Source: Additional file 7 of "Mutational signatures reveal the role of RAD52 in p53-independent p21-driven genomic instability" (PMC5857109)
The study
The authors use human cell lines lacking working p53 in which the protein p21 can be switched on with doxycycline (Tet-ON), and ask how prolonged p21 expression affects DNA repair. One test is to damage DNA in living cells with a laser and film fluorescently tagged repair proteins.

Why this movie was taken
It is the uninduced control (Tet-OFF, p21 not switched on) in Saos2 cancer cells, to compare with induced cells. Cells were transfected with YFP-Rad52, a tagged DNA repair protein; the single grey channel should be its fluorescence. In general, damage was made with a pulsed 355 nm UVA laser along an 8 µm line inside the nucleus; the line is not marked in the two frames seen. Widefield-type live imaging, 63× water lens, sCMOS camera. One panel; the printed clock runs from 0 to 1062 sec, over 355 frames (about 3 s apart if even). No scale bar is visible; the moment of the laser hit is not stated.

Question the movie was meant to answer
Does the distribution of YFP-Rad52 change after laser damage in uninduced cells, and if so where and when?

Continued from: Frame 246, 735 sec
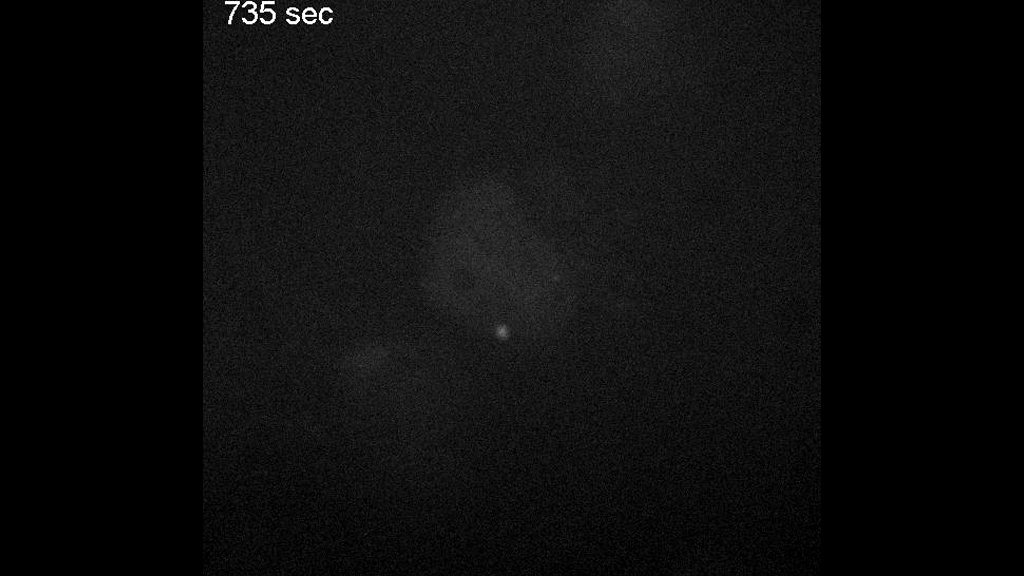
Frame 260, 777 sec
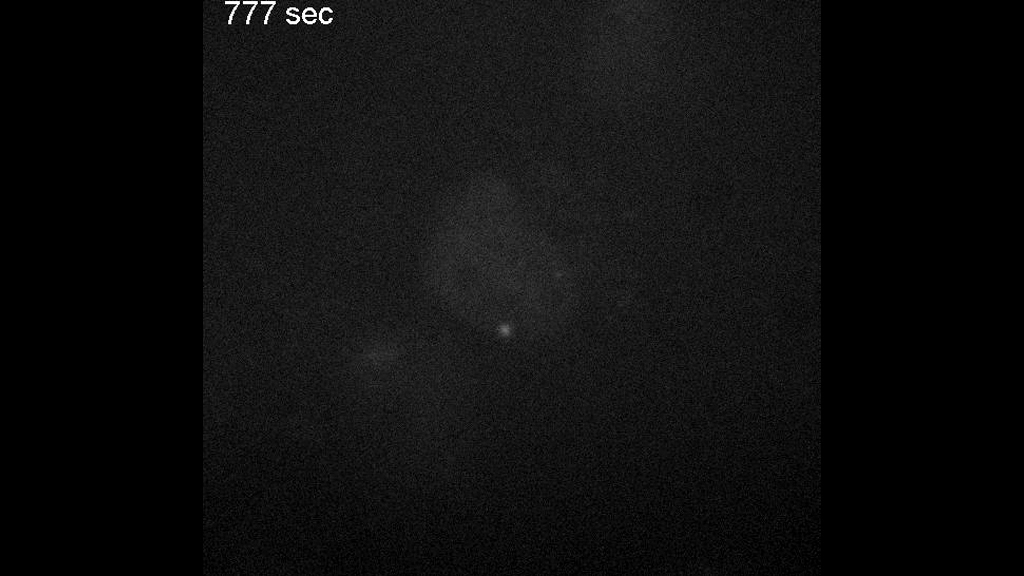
Rad52 remains mobile and nuclear nearly thirteen minutes after the probable hit, with no distinct band returning on the former track. Its nucleoplasmic signal barely changes over these 42 s, so any further YFP bleaching is now hard to separate from noise, and modest late loading on resected DNA could still be missed.

The right-lobe focus is weak in single views around 771–774 s and clearer at 777 s, but combined frames show it throughout, so a Rad52 site persists there. The left probable nucleolus becomes harder to distinguish; with so little nucleoplasmic Rad52 signal left for contrast, this does not show Rad52 entering it.

The peripheral assembly stays compact and is slightly broader, with no sign of breaking up and little change in its total light. Both foci again shift together by a small amount. The blurred neighbouring object moves the same way but considerably further, while the cell at the field edge hardly moves, so the field as a whole is not drifting: these two cells are probably moving themselves.

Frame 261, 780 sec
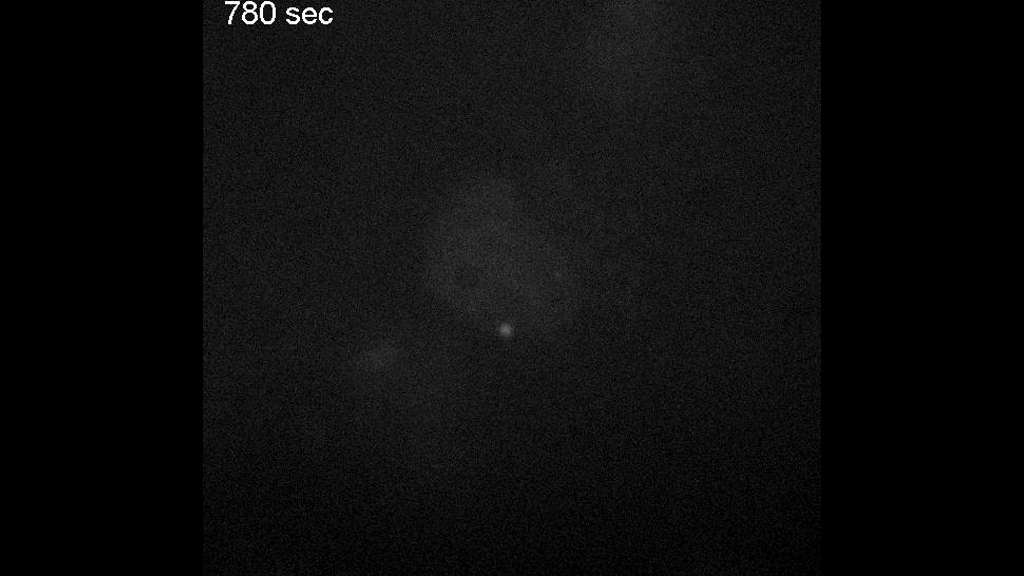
YFP-Rad52 shows no real redistribution over these 3 s: the mobile pool stays nuclear and barely above background, and no band forms on the former track.

The left probable nucleolus, hard to distinguish at 777 s, is again visible as a small dim patch in the same part of the nucleus. Rad52 moving into and back out of it cannot be ruled out from signal this weak, but noise or a slight focal shift is the simpler explanation. Its return supports continued exclusion of Rad52 rather than entry.

The right-lobe focus is slightly fainter but still in place, within the flicker it has shown before, so it gives no evidence of release. The peripheral assembly remains compact and about as bright, consistent with a persistent store of Rad52, though its molecules could still be exchanging with the mobile pool unseen.

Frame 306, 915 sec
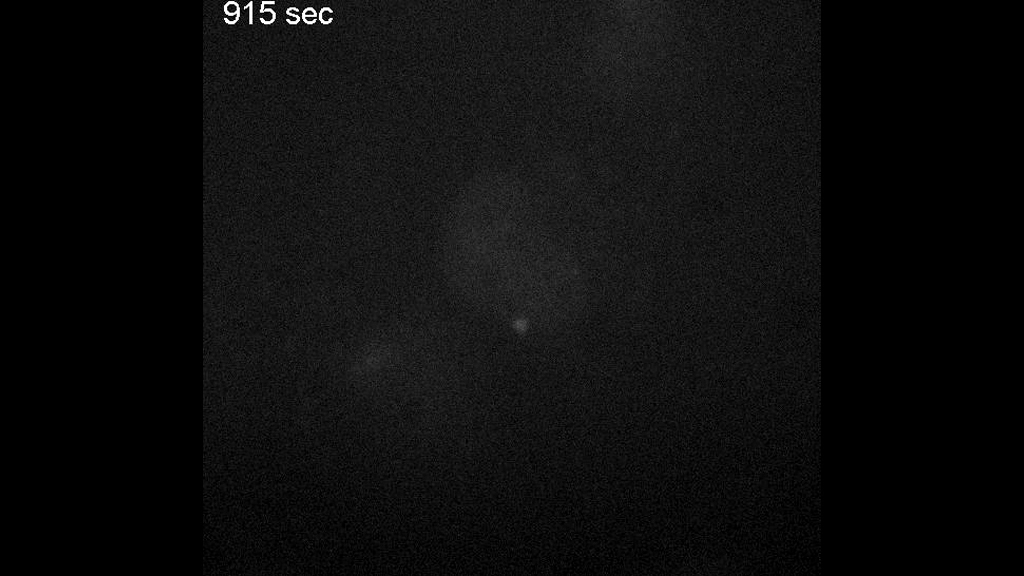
The nucleus itself is moving, carrying its Rad52 sites with it. Over these 135 s the peripheral assembly and the right-lobe focus shift steadily by about a tenth of the nuclear width, with both nuclear edges following and faint cytoplasmic granules beyond the right lobe moving the same way. The blurred neighbouring object stays put or drifts slightly the opposite way, and the cell at the field edge hardly moves. Stage drift would move everything together, so crawling of the cell, or cytoskeletal forces repositioning the nucleus, is more likely. The foci roughly keep their spacing, so neither is visibly travelling through chromatin.

About fifteen minutes after the probable hit, no distinct band returns, though weak late loading would be hard to see. The right-lobe focus, close to noise in single views such as 804 s, persists throughout when frames are combined. The peripheral assembly becomes dimmer at its centre and broader, but its total light and that of the nucleoplasm hardly fall. Fading has therefore nearly stopped, and the softening comes from defocus or a real spreading of the assembly rather than from bleaching. Defocus could also explain why the left probable nucleolus is harder to see.

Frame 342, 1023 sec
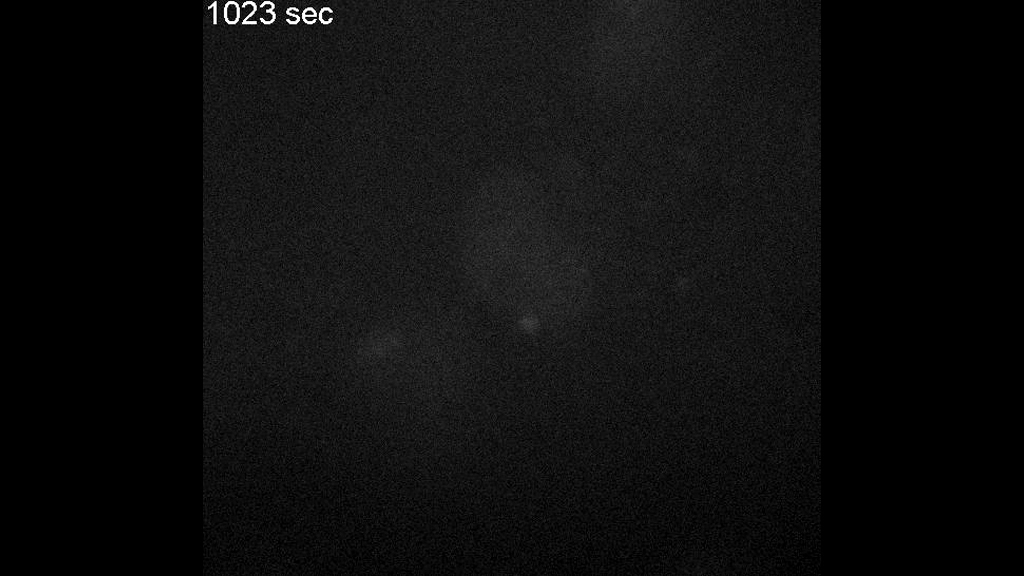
YFP-Rad52 remains nuclear nearly seventeen minutes after the probable hit, with no distinct band returning on the former track. The nucleoplasmic signal is too close to background to exclude weak loading on resected DNA, and since it has stopped falling, part of it may be autofluorescence rather than mobile Rad52.

The peripheral assembly becomes gradually dimmer at its centre and wider without breaking up, while its total light does not fall. Defocus is the likeliest explanation; a physical spreading of the assembly would look similar, but net loss of Rad52 from it would not. The right-lobe focus is hard to identify in single views by 1023 s, yet it still stands out when neighbouring frames are combined, so this Rad52 site has not dissolved.

The nucleus keeps shifting in the same direction and is reshaping as it goes, its left edge advancing about twice as far as the assembly. The blurred neighbouring object shares that sideways shift and also moves toward the level of the assembly. The cell at the field edge hardly moves, so stage drift cannot account for this; both cells are probably crawling or changing shape.

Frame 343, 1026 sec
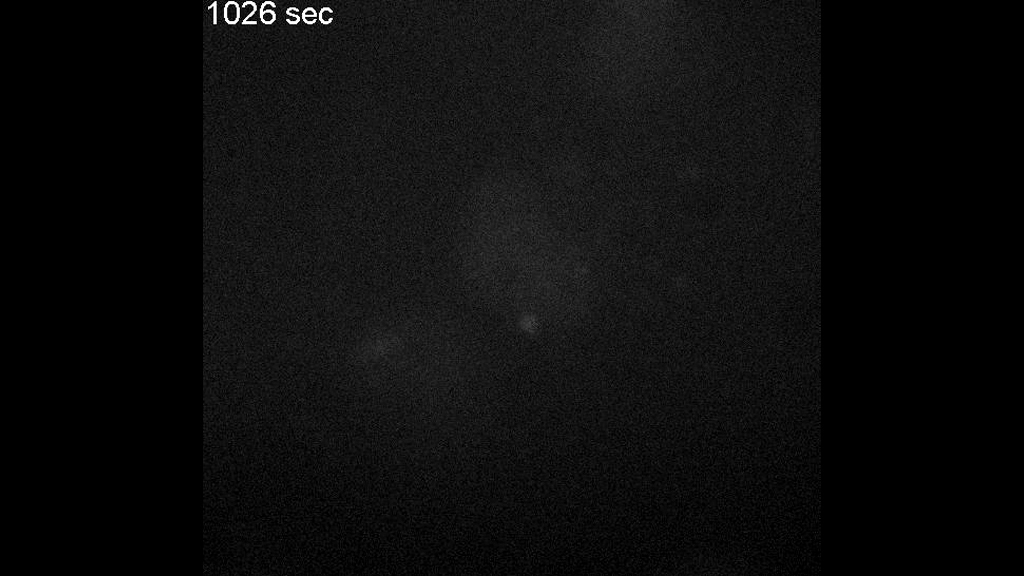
YFP-Rad52 shows no real redistribution over these 3 s: the remaining signal is still nuclear and barely above background, and no band appears on the former track. So little signal is left that weak binding to resected DNA would go unseen.

The peripheral assembly stays in the same place and about as bright, with slight changes in its outline no larger than noise. This fits a lasting store of Rad52, but it cannot show whether its molecules exchange. A very faint speck in the right lobe is most probably the same focus as before: it is no stronger than single-frame noise would allow, but it lies where the focus stands out once neighbouring frames are combined, so that Rad52 site persists. The neighbouring object and the nucleus also hold their positions, as expected if the earlier shift was slow.

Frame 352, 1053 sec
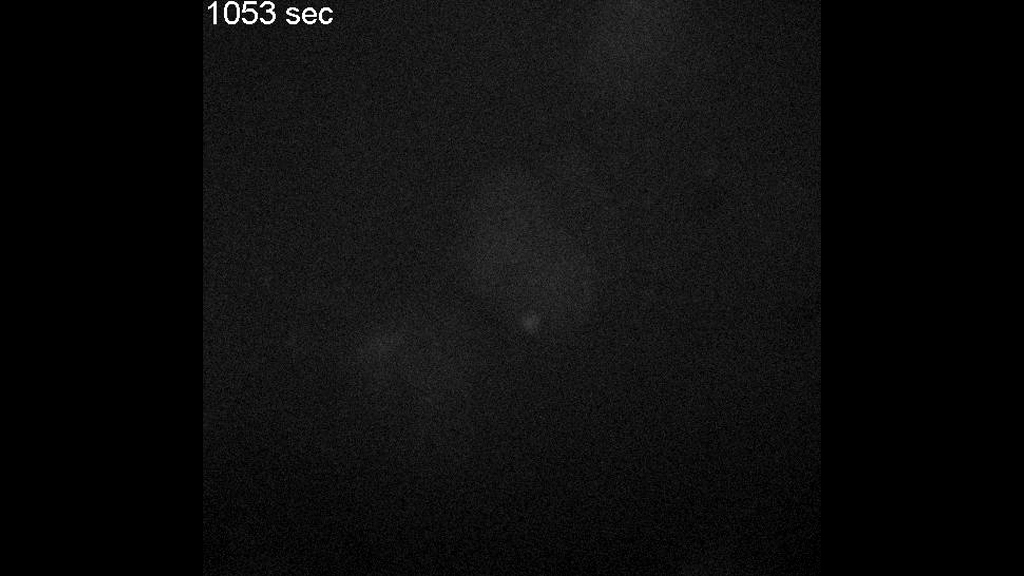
YFP-Rad52 shows no real redistribution over these 27 s: the remaining signal stays nuclear and barely above background, and no distinct band returns on the former track more than seventeen minutes after the probable hit. Weak late binding to resected DNA would still go unseen, so only a strong second wave can be excluded.

The peripheral assembly persists beside the notch, with a slightly smaller, less regular outline at 1053 sec. It looked compact and round a few seconds earlier, so this is within the noise and does not show Rad52 leaving or the assembly breaking up. The right-lobe speck of 1026 sec is too weak to follow from view to view, but it remains clear when the frames of this interval are combined, so the Rad52 focus there has lasted from the first minutes to now.

A barely detectable speck well outside the nucleus shifts back and forth between frames. It may be an autofluorescent vesicle or floating particle, and gives no evidence of Rad52 export.

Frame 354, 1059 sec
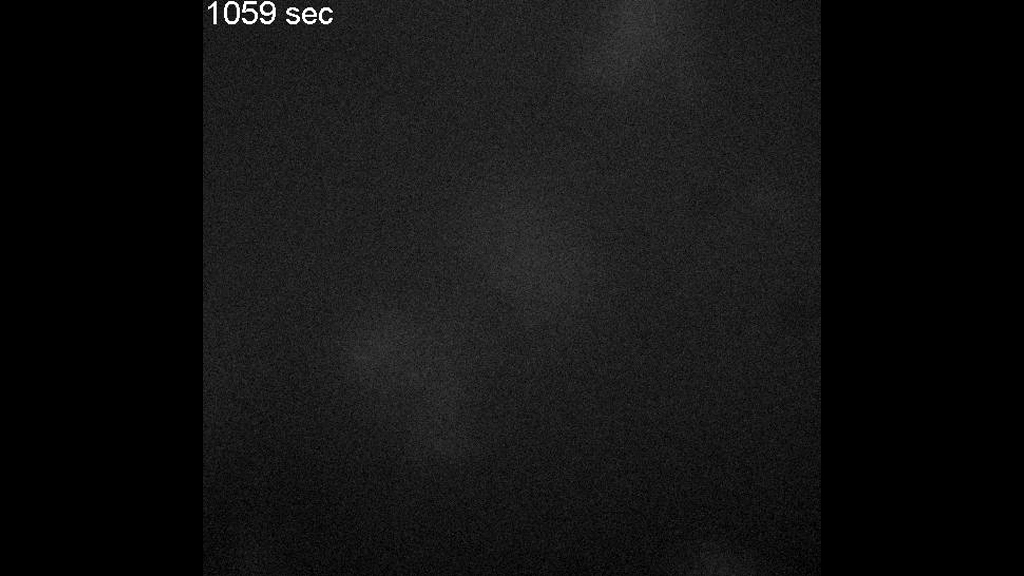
YFP-Rad52 probably has not redistributed here: the view of the cell has changed. Between 1056 and 1059 sec the peripheral assembly, still a small spot beside the notch, vanishes, while the nuclear margin blurs into a soft glow. Neighbouring cells and the cell-free background brighten in the same 3 s, and another hazy object appears at the field edge. Rad52 leaving one assembly could not do that across separate cells, so a focal jump, together with a change in illumination or exposure, is much likelier than dissolution. The spot's smaller look at 1056 sec fits the dimmer field of that moment.

The nucleus now glows little more than its neighbours, which probably carry little or no YFP-Rad52. Part of what I have lately called the mobile pool may therefore be autofluorescence or out-of-focus light. This frame can test neither late capture on the track nor the assembly's fate.

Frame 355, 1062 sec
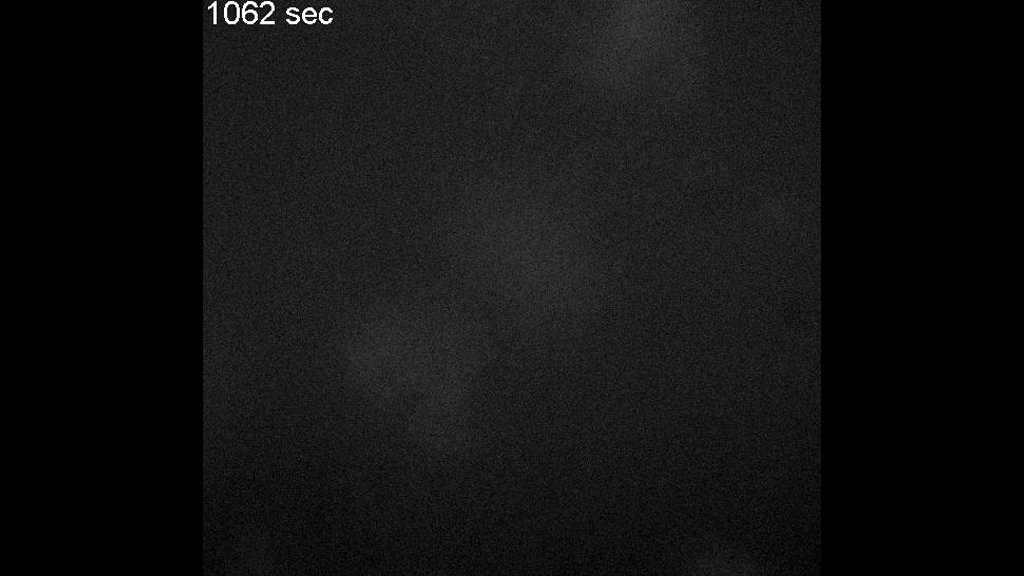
YFP-Rad52 shows no detectable change over these last 3 s. The damaged cell's nucleus and its neighbours keep the same soft glow, and the peripheral assembly does not come back into view. The blurred state of 1059 sec therefore lasts at least two frames, which fits a lasting focal shift better than a brief flicker. The assembly's Rad52 may well still be there, unseen.

The movie's answer rests on its first three and a half minutes. Without p21 induction, Rad52 is captured along the probable laser track within about 10 s of the first bleached view, stands out there at 102 sec, keeps about a third of that contrast at 180 sec and is lost in the nucleoplasm by about 200 sec. Early binding is therefore fast and short-lived, probably upstream of extensive resection. No strong second wave follows up to about 1056 sec, but a faint late line near the track is unexplained, bleaching leaves weak loading untested, and the loss of the band does not show that the breaks were repaired.

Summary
Rad52 binds single-stranded DNA and anneals complementary strands, so damage can draw it from a mobile nuclear pool. At 0 sec YFP-Rad52 fills this uninduced Saos2 nucleus to saturation. Between 12 and 15 sec, signal drops sharply in the middle and lower nucleus, most probably because the UVA laser fired and bleached YFP. By 18 sec unbleached protein is flowing back, showing that much of the Rad52 is mobile. Rad52 then gathers along the probable laser track: a ridge is detectable by 21–24 sec and a clear band by 102 sec. The band weakens from 114 sec, keeps about a third of its contrast at 180 sec and is lost by about 200 sec, although foci remain. Afterwards the nucleoplasm fades, mainly through probable bleaching, and levels off at about 750 sec near the brightness of unlabelled neighbours. The nucleus slowly reshapes, and after about 780 sec moves by roughly a tenth of its width. A bright assembly at the nuclear edge, beside the notch, persists until 1056 sec. At 1059 sec it vanishes as the whole field changes, probably through a focal jump, so its fate is unknown.

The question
Yes, but the movie answers only partly. YFP-Rad52 redistributes into a straight band between the probable nucleoli, reaching into the right lobe. The band begins within about 10 s of the probable hit (21–24 sec), is clear at 102 sec, faint at 180 sec and gone by about 200 sec. The 15 and 18 sec frames show the loss and refilling that precede it. The line is unmarked, so the site and time of damage are inferred, and saturation hides the starting distribution and the band's true peak. No strong second wave appears up to about 1056 sec, but weak late recruitment remains open. In the study's other movies, an induced Saos2 cell and an uninduced Li-Fraumeni cell keep a visible band beyond eight minutes although YFP fades there too, so the loss here is probably release rather than bleaching. One cell of each kind cannot show what p21 changes, and loss of the band does not show repair.

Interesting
1. Rad52 is captured within seconds and released within about three minutes. This could reflect an early tether, such as poly(ADP-ribose) or RNA–DNA hybrids, rather than extensively resected DNA. I am fairly sure of the transient band, but not of its cause. From about 500 sec, combined frames also show a faint line along or just beside the track; it could be slow loading, laser-made autofluorescence or nuclear texture. PARP inhibition, RNase H1 expression, MRE11 inhibition and DNA-binding mutants of Rad52 could separate these, with YFP-only and untransfected irradiated controls.

2. A compact assembly beside the notch outlasts the band and probably predates the hit. It could be a repair centre, a micronucleus-like body or an aggregate of overexpressed protein. After about 700 sec it broadens while its total light stays nearly constant, which suggests defocus or spreading rather than loss of Rad52. Its persistence is clear; its identity is not. Staining for RPA, γH2AX, DNA and lamin, FRAP, and endogenously tagged Rad52 would help.

3. Small foci in the right and upper lobes outlast the band, and one appears within the former track. The right-lobe focus lasts to about 1053 sec and the track focus to roughly 890 sec, although single frames often hide them. They may be pre-existing breaks or stressed replication sites, or new damage foci; I am unsure, because saturation hid them earlier, though companion cells carry similar foci before their hit. Unsaturated imaging before the hit, with a PCNA or RPA marker and z-stacks, would distinguish these.

